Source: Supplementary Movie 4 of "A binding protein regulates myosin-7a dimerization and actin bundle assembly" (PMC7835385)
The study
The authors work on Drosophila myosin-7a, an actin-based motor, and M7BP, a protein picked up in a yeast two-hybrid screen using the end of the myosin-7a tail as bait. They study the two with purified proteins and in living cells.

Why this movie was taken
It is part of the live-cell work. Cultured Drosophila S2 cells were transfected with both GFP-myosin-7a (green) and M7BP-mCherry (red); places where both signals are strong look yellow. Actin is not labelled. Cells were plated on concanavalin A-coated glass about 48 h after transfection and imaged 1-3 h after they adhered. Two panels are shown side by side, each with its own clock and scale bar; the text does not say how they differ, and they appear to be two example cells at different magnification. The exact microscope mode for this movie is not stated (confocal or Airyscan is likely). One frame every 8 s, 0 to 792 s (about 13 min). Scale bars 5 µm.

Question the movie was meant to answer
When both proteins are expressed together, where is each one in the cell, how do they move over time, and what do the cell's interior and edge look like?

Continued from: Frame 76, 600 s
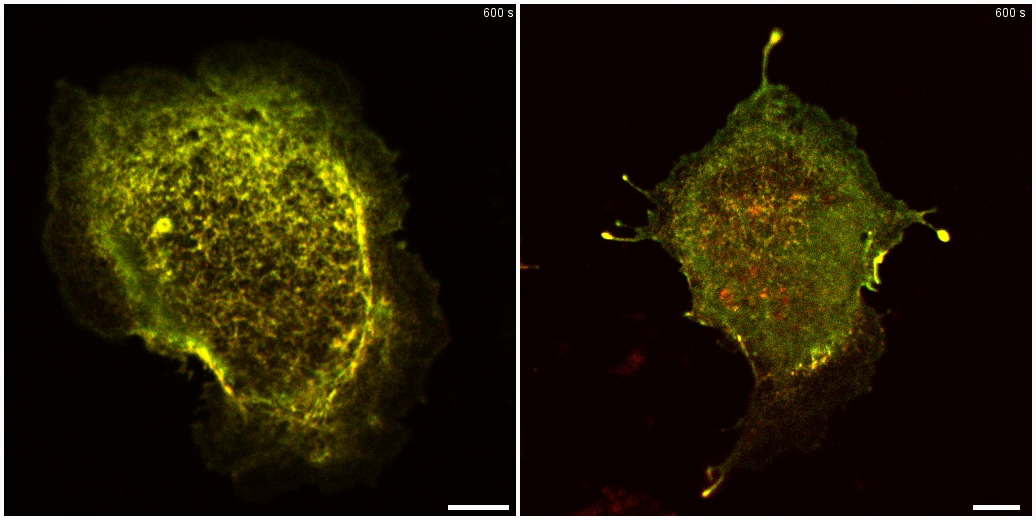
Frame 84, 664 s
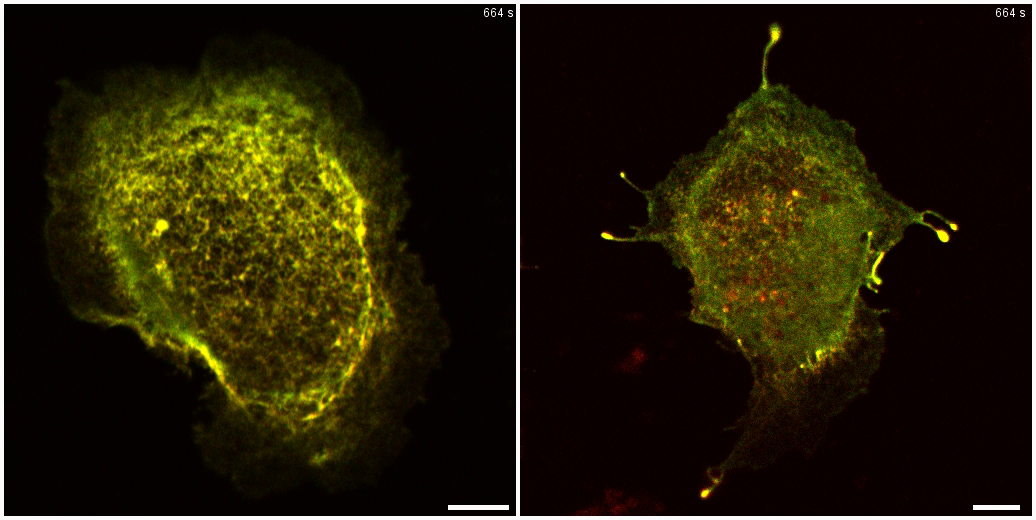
Myosin-7a and M7BP stay together at the tip of a growing filopodia-like process. In the second cell, the slender process on the flank opposite the paired side tips, unchanged in length for minutes, starts to lengthen from about 624 s and gains roughly 0.4 µm by 664 s, its bulb carrying both proteins. Its tip stays sharp, so growth fits better than a change of focus; actin assembly at the tip, with motors keeping pace, would do this.

The thin side tip, reduced to a stub at 592 s, reappears at 648 s beside its thick neighbour as a formed, double-labelled bulb, and the thick one's shaft is visible again, so bending through focus still fits best there. Beads at the tail's base gather into a shorter, brighter row, probably a consolidating fold or actin bundle.

In the more magnified cell, the small coated compartment closes. Its lumen fills by about 608-624 s, leaving a solid bright body that shrinks slightly and keeps a small appendage to 664 s. A vacuole losing volume inside a persistent coat or actin shell would do this, although a vesicle moving through focus remains possible. The cluster beneath it draws out into a strand, and the lamella along the concave side raises a thin rim from about 640-656 s, probably a new ruffle.

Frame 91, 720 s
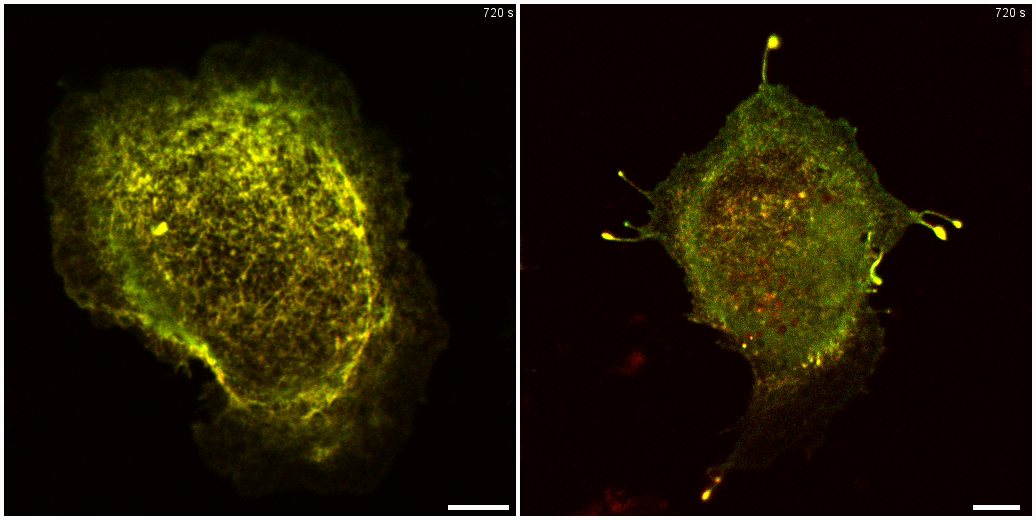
Myosin-7a and M7BP stay at filopodia-like tips whether their process shortens or grows. In the second cell, the bulb opposite the tail moves steadily toward the cell body, by nearly 1 µm over 56 s, while its base stays put. Gradual retraction with the motor held at the tip would look like this; gradual tilting out of plane could contribute. Meanwhile the slender process on one flank continues to lengthen with both proteins in its tip. The paired side tips spread apart without losing label, and on the opposite flank a short tip that had blurred out reappears by 720 s, already formed, as if it too bends through focus. The loop behind the tail's end bulb collapses into a bead on the process.

In the more magnified cell, the compact body absorbs its appendage and becomes a solid oblong by about 704 s, while the strand beneath it thins. From about 688 s, the lower central mesh draws into a few longer, branched strands carrying both proteins, partly dispersing by 720 s; this is probably brief cortical bundling. Lamella features still creep inward at about 10 nm/s. The thin rim on the concave-side lamella fades, consistent with the ruffle settling.

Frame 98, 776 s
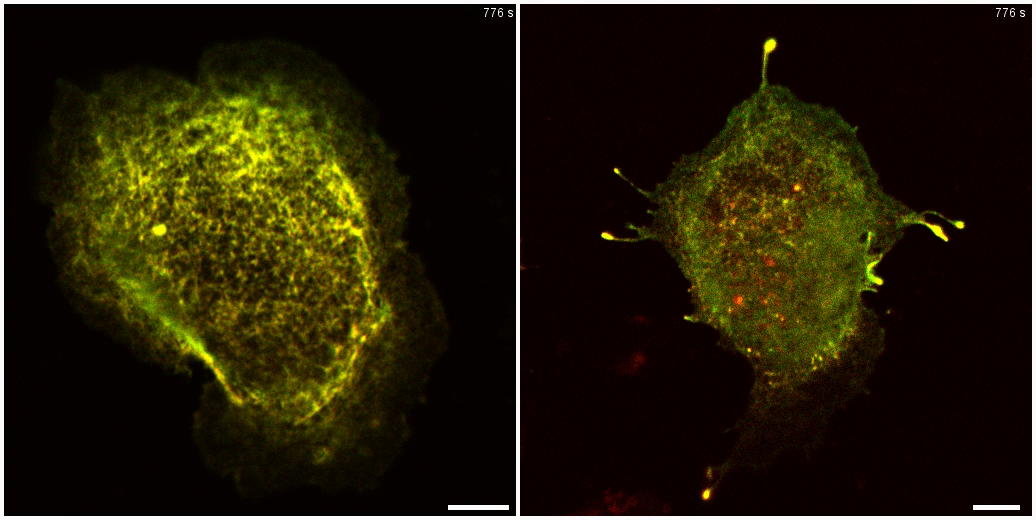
Myosin-7a and M7BP stay together on the compact body of the more magnified cell while the scaffold around it loosens. The body shortens from an oblong to a rounder spot by 776 s, as a compacting coat or actin patch would, although rotation could contribute. The strand beneath it breaks into dots and is almost gone by about 760 s, and the long central strands return to a finer mesh, so that bundling was brief. The opposite band becomes beaded, while the crumpled rim at the concave notch smooths out, probably as local cortex and ruffles rearrange.

In the second cell, the process opposite the tail shortens by about another 0.4 µm, more slowly than before, while the slender flank process lengthens by a similar amount; both tips keep both proteins. Growth and retraction are therefore set locally, not by the amount of motor at a tip alone. The thick side bulb stretches along its process without losing either protein. A short double-labelled projection becomes clearer on the flank near the tail from about 760 s, at a site where similar short tips came and went earlier. The nearby looped fold turns spiky, with some parts richer in myosin-7a, and a few M7BP-rich puncta brighten separately, again showing incomplete coupling.

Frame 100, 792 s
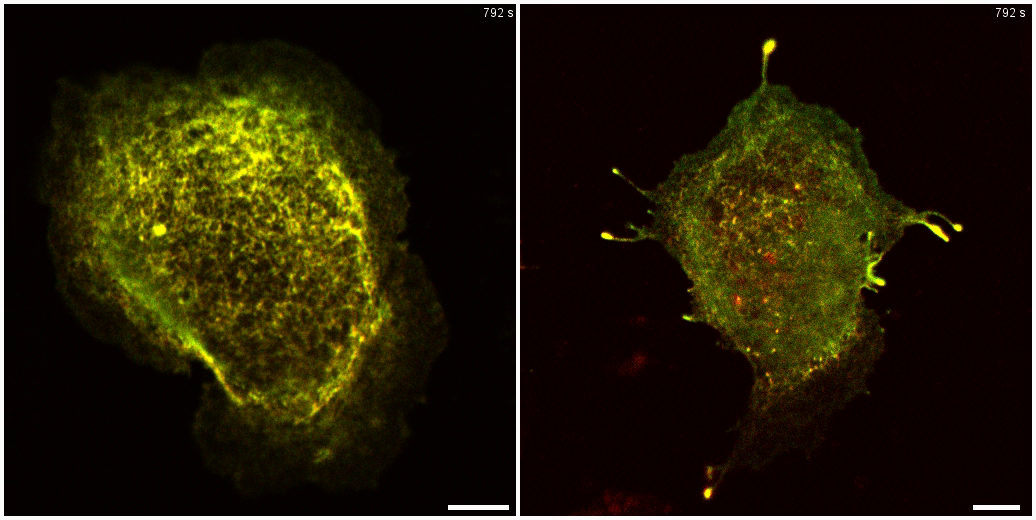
Myosin-7a and M7BP end the movie as they began, together on a scaffold that keeps rearranging while its overall pattern lasts. In the more magnified cell, the mesh keeps exchanging its fine strands, but the central network and the band around it remain, and lamella features still creep inward, as expected for an actin cortex that turns over and flows; a moving membrane network is still possible. The compact body holds both proteins with little change. Deeper along the concave edge, a faint loop at 784 s draws in to a small ring about 1 µm across by 792 s, perhaps another vacuole gaining a coat or one entering focus.

In the second cell, every tip keeps both proteins. The slender flank process is still lengthening and has gained about 1.2 µm since 624 s, roughly 7 nm/s, close to the speed reported for M7BP-paired myosin-7a on actin (PMC12125552); actin assembly could equally set that rate. The flank projection persists, and the spiky fold stays partly richer in myosin-7a. The brightest M7BP-rich puncta dim by 792 s, so their brightening was brief. The pair therefore usually travels together, but not obligatorily; co-localisation alone cannot show that M7BP activates the motor.

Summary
Myosin-7a, an actin motor, and M7BP, its tail partner, mostly share a lasting pattern built from short-lived, moving parts. From 0 to 792 s, both occupy a central mesh and a band bordering the thin lamella in the more magnified cell, and the bulbous tips of filopodia-like processes in the second. Mesh strands are replaced within about 20-40 s and coarsen at times (about 130-180, 272-300 and 520-590 s), probably as cortical actin turns over. Features in the lamella creep inward all round the cell at about 11 nm/s, as in actin retrograde flow, whereas beads on the process shafts travel tipward at about 10-20 nm/s. Near the concave edge, small double-labelled bodies and rings form, fill and fade: one ring fills by about 270 s and is almost gone by 336 s, while another site is ring-like at 384 s, hooked at 544 s, ringed again by 576-600 s and solid by 664 s. Tips keep both proteins while their processes bend, shorten or grow. M7BP-rich puncta and myosin-7a-rich margins, present from the start, show incomplete coupling.

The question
The movie answers most of it. Location is clear: both proteins lie together at tips, in the mesh and along the band, with some M7BP in separate interior puncta and relatively more myosin-7a in the second cell's margin opposite the tail and in folds. The interior is a reticular network with occasional vacuole-like rings; the edge carries a dim lamella, ruffles and, in the second cell, bulb-tipped processes. Movement runs two ways: inward in the lamella and tipward in the shafts. The process opposite the tail shortens by about 1 µm (144-290 s), lengthens by about 1.5 µm (to 670 s) and shortens again, while a slender flank process grows about 1.2 µm from 624 s. Other tips blink out because they bend through focus. Actin is unlabelled here, but in another cell of the same study, labelled for actin, the myosin-7a mesh partly coincides with actin strands. Without single-protein cells, this movie cannot show that M7BP activates, pairs or recruits the motor.

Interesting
1. Tipward beads carry both proteins at about 10-20 nm/s, somewhat faster than the roughly 8 nm/s reported for purified myosin-7a with M7BP (PMC12125552), and continue while a process shortens. I am fairly sure of the direction, less sure that single motors walk. Single-molecule imaging, a motor-dead mutant and an actin speckle marker would test it.

2. Rings about 1-1.5 µm across repeatedly form and fill near the concave edge (136, 384, 600 s). They could be macropinosomes gaining and losing an actin coat that carries both proteins, or vesicles crossing the focal plane. I am moderately sure they are transient, unsure what they are. Fast z-stacks with fluid dextran, a membrane marker and an actin probe would test this.

3. The two proteins separate at opposite ends: myosin-7a-rich folds at the margin (0-168, 424-440, 512-592 s) and M7BP-rich, motor-poor puncta inside, whose excess of M7BP falls steadily by about half. M7BP may have a motor-independent endosomal pool, but similar puncta appear in another cell of the study that carries mCherry on an actin probe instead, so an mCherry or lysosomal artefact is a real alternative, and the display seems rescaled as label bleaches. Confidence is low. Simultaneous imaging, tag swapping, organelle markers and endogenous M7BP staining would test it.

